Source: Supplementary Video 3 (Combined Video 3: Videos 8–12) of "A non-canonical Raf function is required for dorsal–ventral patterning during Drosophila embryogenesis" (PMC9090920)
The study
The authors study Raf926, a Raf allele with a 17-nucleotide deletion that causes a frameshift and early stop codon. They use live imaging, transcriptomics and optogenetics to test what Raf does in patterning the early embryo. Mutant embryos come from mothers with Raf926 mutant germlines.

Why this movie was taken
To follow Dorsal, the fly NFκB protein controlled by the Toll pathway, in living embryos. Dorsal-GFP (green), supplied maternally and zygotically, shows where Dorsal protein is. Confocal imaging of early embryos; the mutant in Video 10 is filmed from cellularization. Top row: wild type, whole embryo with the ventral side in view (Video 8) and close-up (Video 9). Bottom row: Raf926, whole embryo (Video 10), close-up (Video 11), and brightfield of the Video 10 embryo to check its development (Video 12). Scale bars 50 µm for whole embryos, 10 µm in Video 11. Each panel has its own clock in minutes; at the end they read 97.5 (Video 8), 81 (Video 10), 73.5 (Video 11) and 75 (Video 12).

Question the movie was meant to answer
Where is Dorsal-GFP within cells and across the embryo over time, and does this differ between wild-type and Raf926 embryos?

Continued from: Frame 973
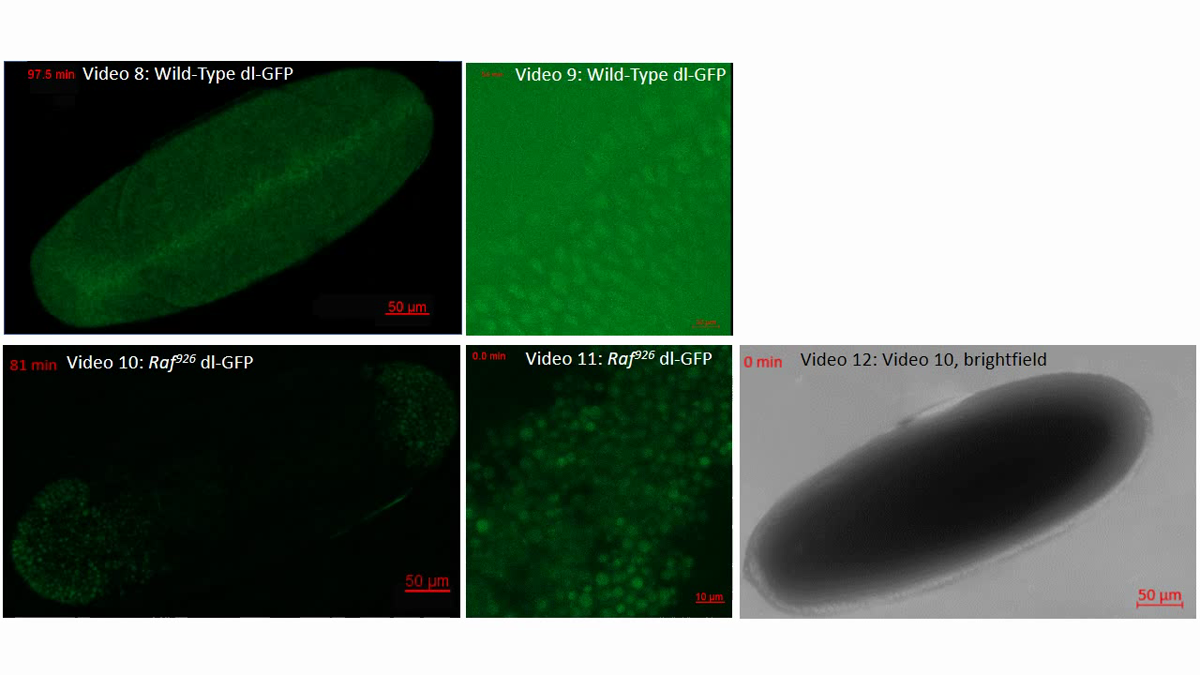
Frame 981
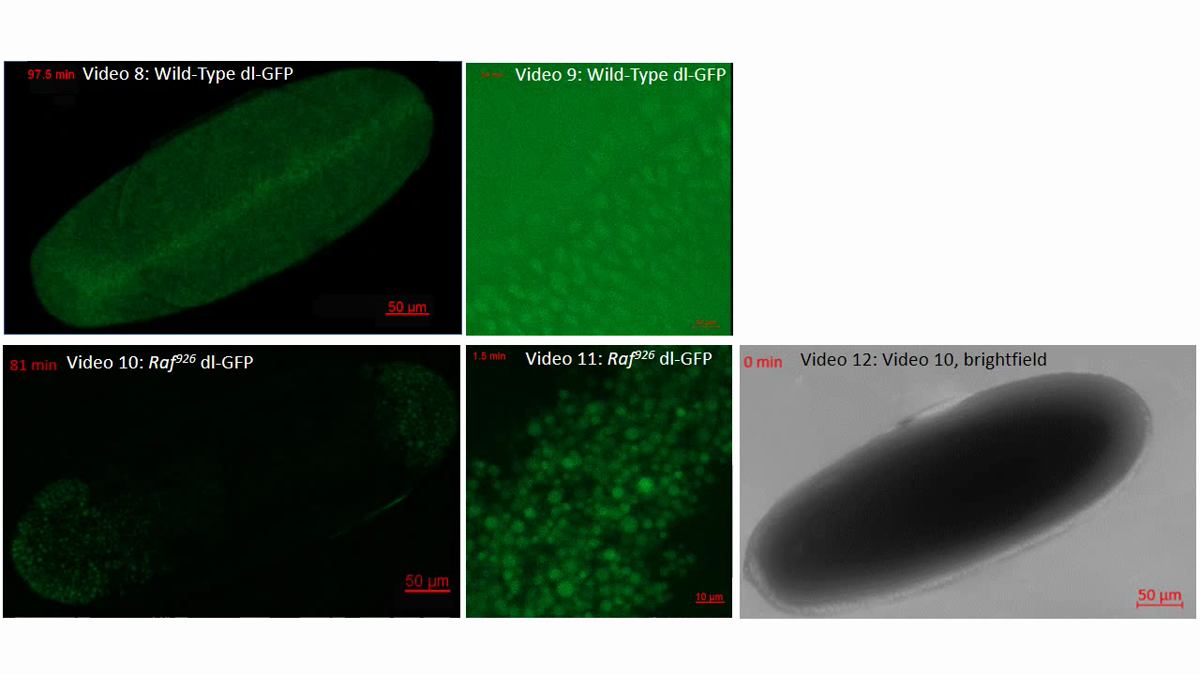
The Raf926 embryo's bright bodies are round and very unequal, from roughly 2–3 µm up to about 6 µm, and packed without regular spacing. Wild-type cycle 14 nuclei sit in an almost perfect lattice about 5.6 µm apart and are alike in size, so these bodies are unlikely to be nuclei. Yolk granules fit best: in wild-type embryos they are autofluorescent and average about 2.4 µm across (PMC8024676). Dorsal-containing inclusions remain possible, and a yolk marker or an embryo lacking Dorsal-GFP would decide. No smooth layer of Dorsal-filled nuclei is seen among or above them.

Between the opening picture and 1.5 minutes the whole arrangement changes at once, with brighter, sharper bodies. Neither Dorsal synthesis nor import into fixed nuclei could do this, and the bodies themselves cannot be matched between the two, so the opening picture probably comes from another moment and the jump should not be read as biology. The brightfield clock remains at zero.

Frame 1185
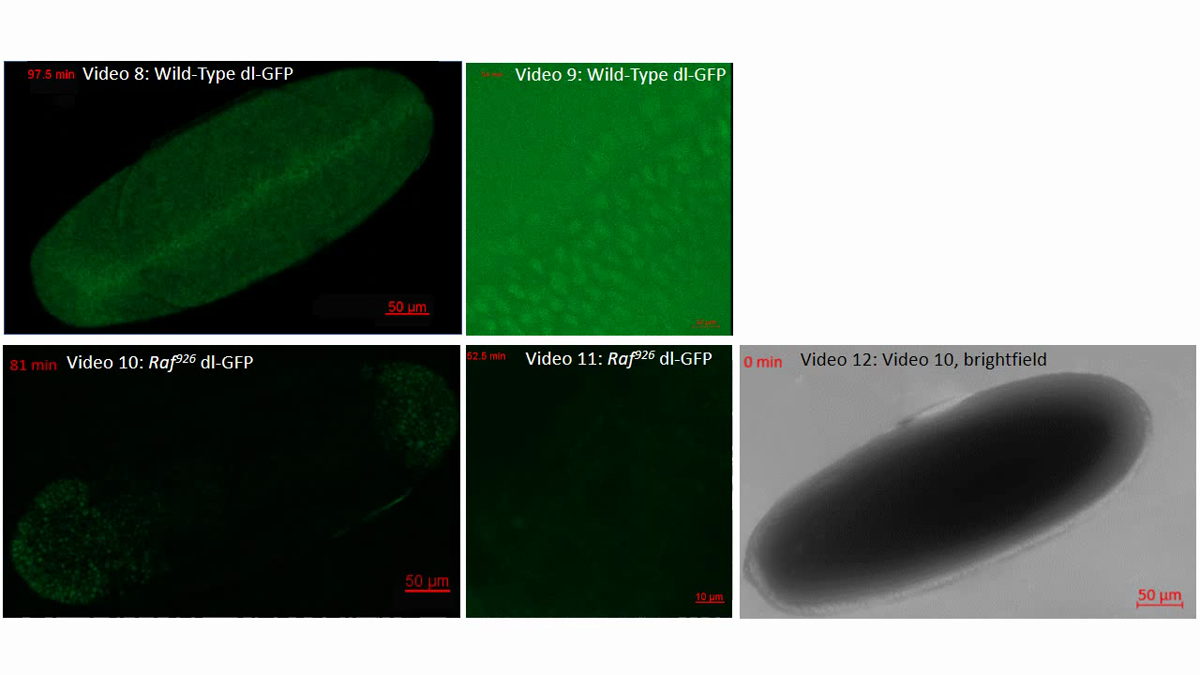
The Raf926 embryo never shows an array of Dorsal-filled nuclei in the filmed region, and the bright bodies there fade away. At first they drift together by up to about 1 µm between time points, as granules carried in a flow would. By about 10.5 minutes on the close-up's clock they have dimmed and blurred most in the middle of the field, while bodies at the sides stay distinct; this arrangement is the one shown as the opening picture, which therefore belongs here. By 18–27 minutes a weak haze with a few bright bodies remains, by about 35 minutes only traces persist, and by 52.5 minutes almost nothing is left.

Nothing leaks visibly from the bodies into the cytoplasm, because the diffuse signal falls too. Probable causes are bleaching at high zoom and yolk sinking from focus as contents shift inward. The uneven early loss favours movement, and the later general fade fits bleaching. The bodies in the whole mutant embryo persist at the poles to 81 minutes, so the fade is not embryo-wide and says little about Dorsal stability. The brightfield clock remains at zero, leaving embryo health untested.

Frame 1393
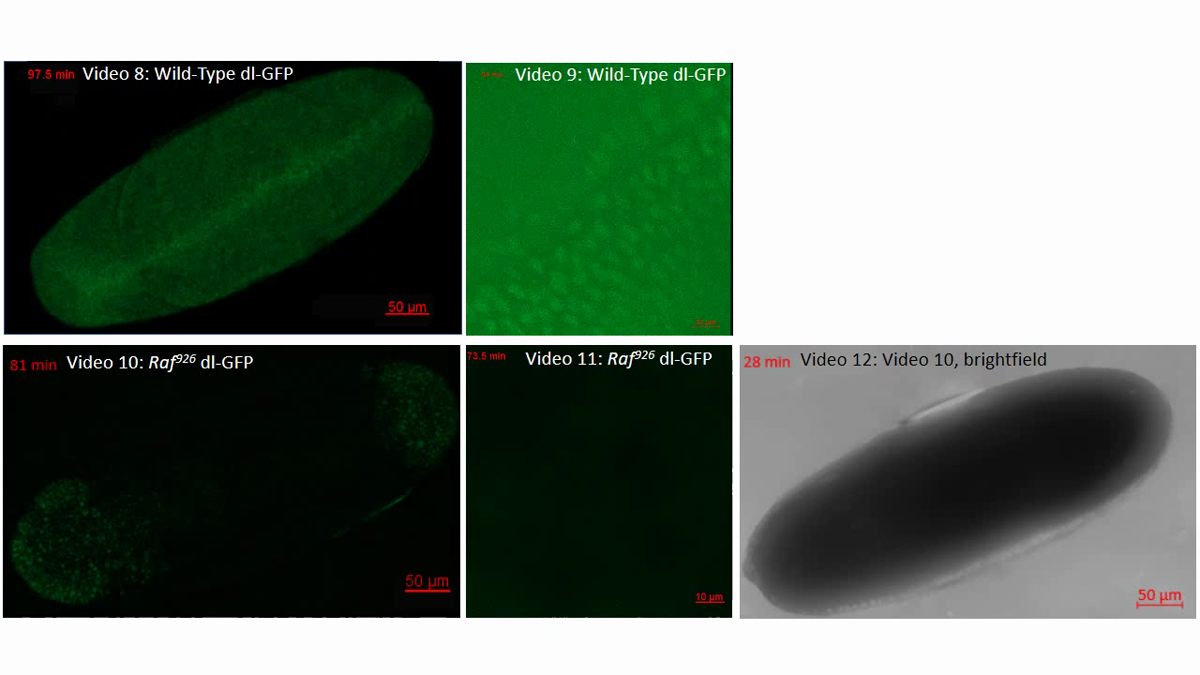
The Raf926 embryo stays intact and keeps its basic architecture for its first 28 minutes in brightfield. Opaque yolk remains surrounded by a continuous, clearer cortex, so the missing nuclear Dorsal-GFP in this same embryo cannot be blamed on gross collapse or rupture. At matching clock times the bright bodies of the fluorescence film overlie the opaque yolk, while the clear cortex along the flanks holds only the faint, featureless signal; at the poles the bodies come closer to the surface. That supports reading the bodies as yolk and the faint cortex as cells without nuclear Dorsal.

The outline gradually becomes slightly longer, mainly at one pole, and the yolk border along one flank looks faintly indented by the end. Cytoplasm or yolk may be shifting within the eggshell, although drift, rolling or refocusing could produce the same change. That slow movement overlaps with the bodies' advance and retreat between 13 and 24 minutes, giving some support to flow through focus.

No deep furrow is visible, but filming began at cellularization, so gastrulation may not yet be due. The mutant close-up stays almost empty to 73.5 minutes. Later brightfield must show whether the embryo stays healthy.

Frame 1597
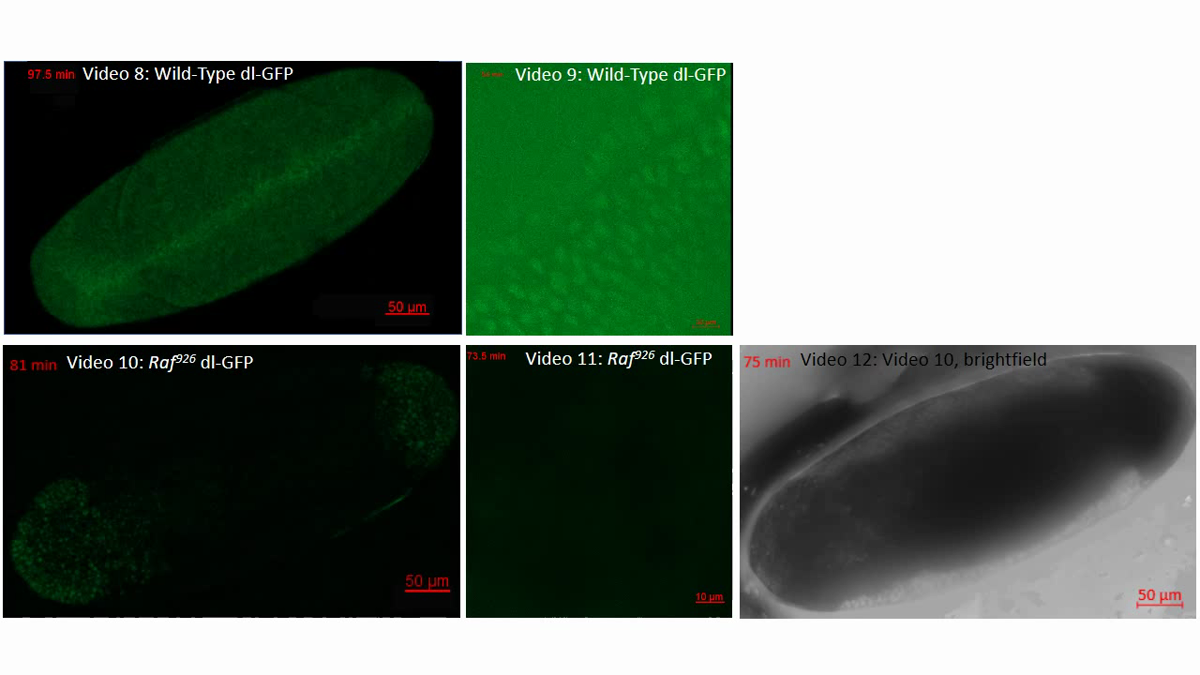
The Raf926 embryo goes on changing shape, so it has not simply arrested or burst. A small notch appears on one flank near a pole at about 36 minutes, shifts toward that pole and flattens by about 51–61. From about 65 minutes an indentation deepens at this flank, and by 75 it is a step beside a clear pocket. The opposite end becomes paler and mottled from about 50 minutes, probably as yolk there thins or is displaced, although focus clearly shifts late. From other work, embryos without Torso-pathway input at the posterior fail to make the posterior midgut invagination, and their extending germband buckles (PMC4636290); the notch could be such a buckle or another fold, but cells are not resolved. No straight midline furrow is seen in this view.

The pale end and the tissue beyond the late notch match the two caps of bright bodies at 70–75 minutes, while the trunk between them stays opaque. The trunk's dark fluorescence therefore does not mean that the trunk is empty: its contents probably lie below the confocal plane, or the bodies have been driven poleward by the same reshaping. Either is more plausible than Dorsal degradation. Movement shows that development continues but does not establish health.

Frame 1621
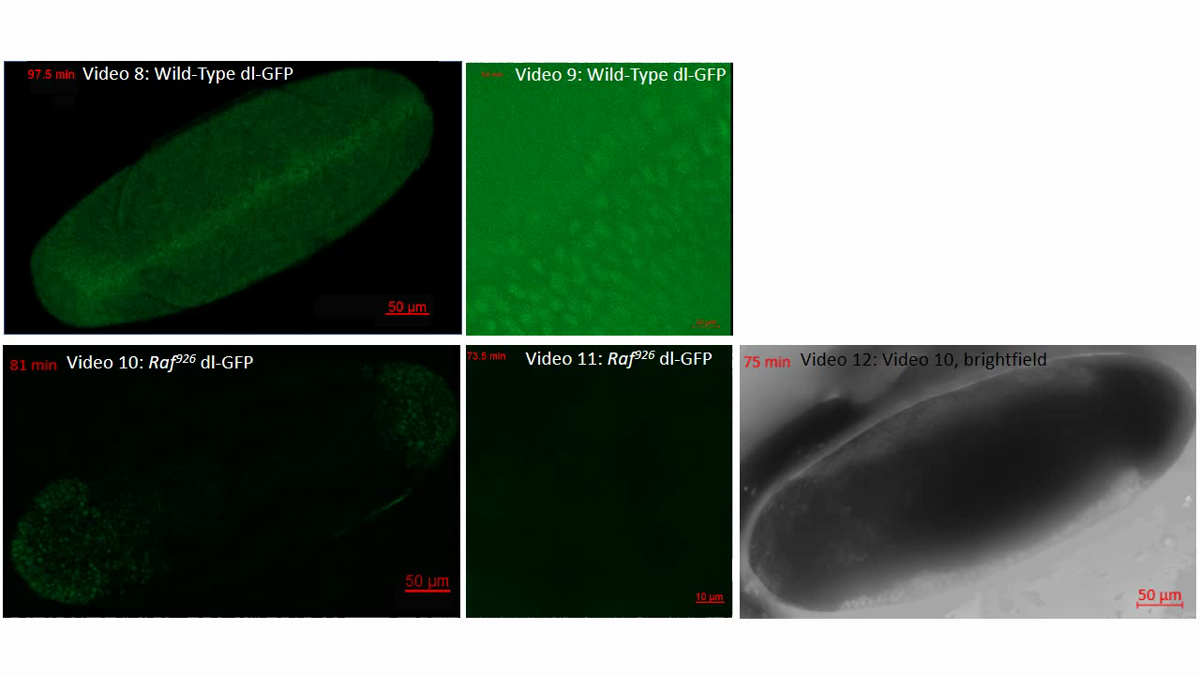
Neither embryo visibly changes: every panel holds its last time point, so no development has passed and the stillness does not mean Dorsal has reached a steady state.

The endpoints do differ. Wild-type Dorsal-GFP is mostly diffuse, with a thin midline stripe left after gastrulation, while the close-up, stopped at an earlier stage, still shows a band of weakly nuclear Dorsal. This fits Dorsal leaving nuclei as Toll signalling falls. The Raf926 embryo has formed no array or band of Dorsal-filled nuclei at any time in view; its faint cortex stays smooth, and the bright bodies that end in two polar caps are most likely yolk.

The movie therefore supports a loss of nuclear Dorsal without maternal Raf, as expected if Dorsal is never released into ventral nuclei, but it does not show which step fails. Viewing angle and imaging settings remain caveats. A nuclear marker, a yolk control lacking Dorsal-GFP and matched ventral views would separate failed nuclear import from low Dorsal level.

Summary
Dorsal links Toll signalling to ventral cell fate. From other work, Toll destroys Cactus, and the freed Dorsal enters ventral nuclei and activates *twist* and *snail*. The wild-type embryo starts with an ordered array of Dorsal-filled ventral nuclei, and no division is seen before gastrulation, which fits cycle 14. A midline furrow opens by 43.5 minutes and closes by 52.5, leaving a band of Dorsal-positive nuclei. These lose most of their contrast between about 58 and 68 minutes, and by 88 Dorsal is diffuse, probably because Toll signalling falls and Cactus returns, perhaps helped by cell divisions. The close-up shows cells stretching toward the furrow while Dorsal stays nuclear to about 43 minutes, then nuclear contrast falling; its field-wide brightening is probably optical.

The Raf926 embryo, filmed from cellularization, shows no Dorsal-filled nuclear array, midline band or furrow. Its cortex carries only a faint, smooth signal. Brighter, uneven round bodies lie deeper, over the opaque yolk, and are most likely autofluorescent yolk granules. They advance and retreat along the trunk, then gather in two polar caps by 81 minutes. The close-up field is nearly empty by 52.5 minutes, while brightfield shows an embryo that is not ruptured and keeps changing shape, abnormally.

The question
Largely answered. Wild-type Dorsal is nuclear across the ventral side from the start, nuclear in a midline band after furrowing (52.5 minutes), then mostly diffuse (97.5). In Raf926 no nuclear Dorsal-GFP can be made out at any time, and what remains in the cortex is faint and diffuse. The distributions clearly differ in these embryos, as expected if Toll signalling does not release Dorsal into ventral nuclei without maternal Raf.

The cause is not shown. There is no nuclear or yolk marker, the mutant's viewing angle is not stated, stages and imaging settings may not match, and replicates are not shown. Low Dorsal level and failed nuclear import cannot be separated. The opening stills of the wild-type whole embryo and the mutant close-up match about 10.5–12 minutes, so their first jumps are not biological.

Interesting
1. Wild-type midline nuclei lose Dorsal over roughly 30 minutes, two-thirds of it within about 10 minutes, while diffuse flank signal persists. This could be programmed shutdown of Toll signalling, or release at mitosis followed by failure to re-enter. Confidence is moderate, since focus could contribute. Test with a nuclear marker, Cactus imaging and optogenetically sustained Toll signalling.

2. Raf926 bodies range from about 2–3 to 6 µm, lack the regular 5.6 µm spacing of wild-type nuclei and, in the trunk, lie some 35–40 µm inside the outline. Wild-type yolk granules are autofluorescent and average about 2.4 µm (PMC8024676). Confidence that they are yolk is moderate to high; Dorsal-containing inclusions remain possible. Test with histone-RFP, a yolk marker and mutants lacking Dorsal-GFP.

3. The bodies leave the trunk and collect at both poles while brightfield shows an early moving notch, a late deep one and a paler end. A Raf926 embryo with free GFP instead of Dorsal-GFP shows a similar dark middle. Yolk may be pushed poleward by tissue that buckles because terminal patterning is also lost; a confocal plane missing trunk yolk could contribute. Confidence in any one cause is low. Test with light-sheet imaging from several angles, cell tracking and a torso mutant for comparison.

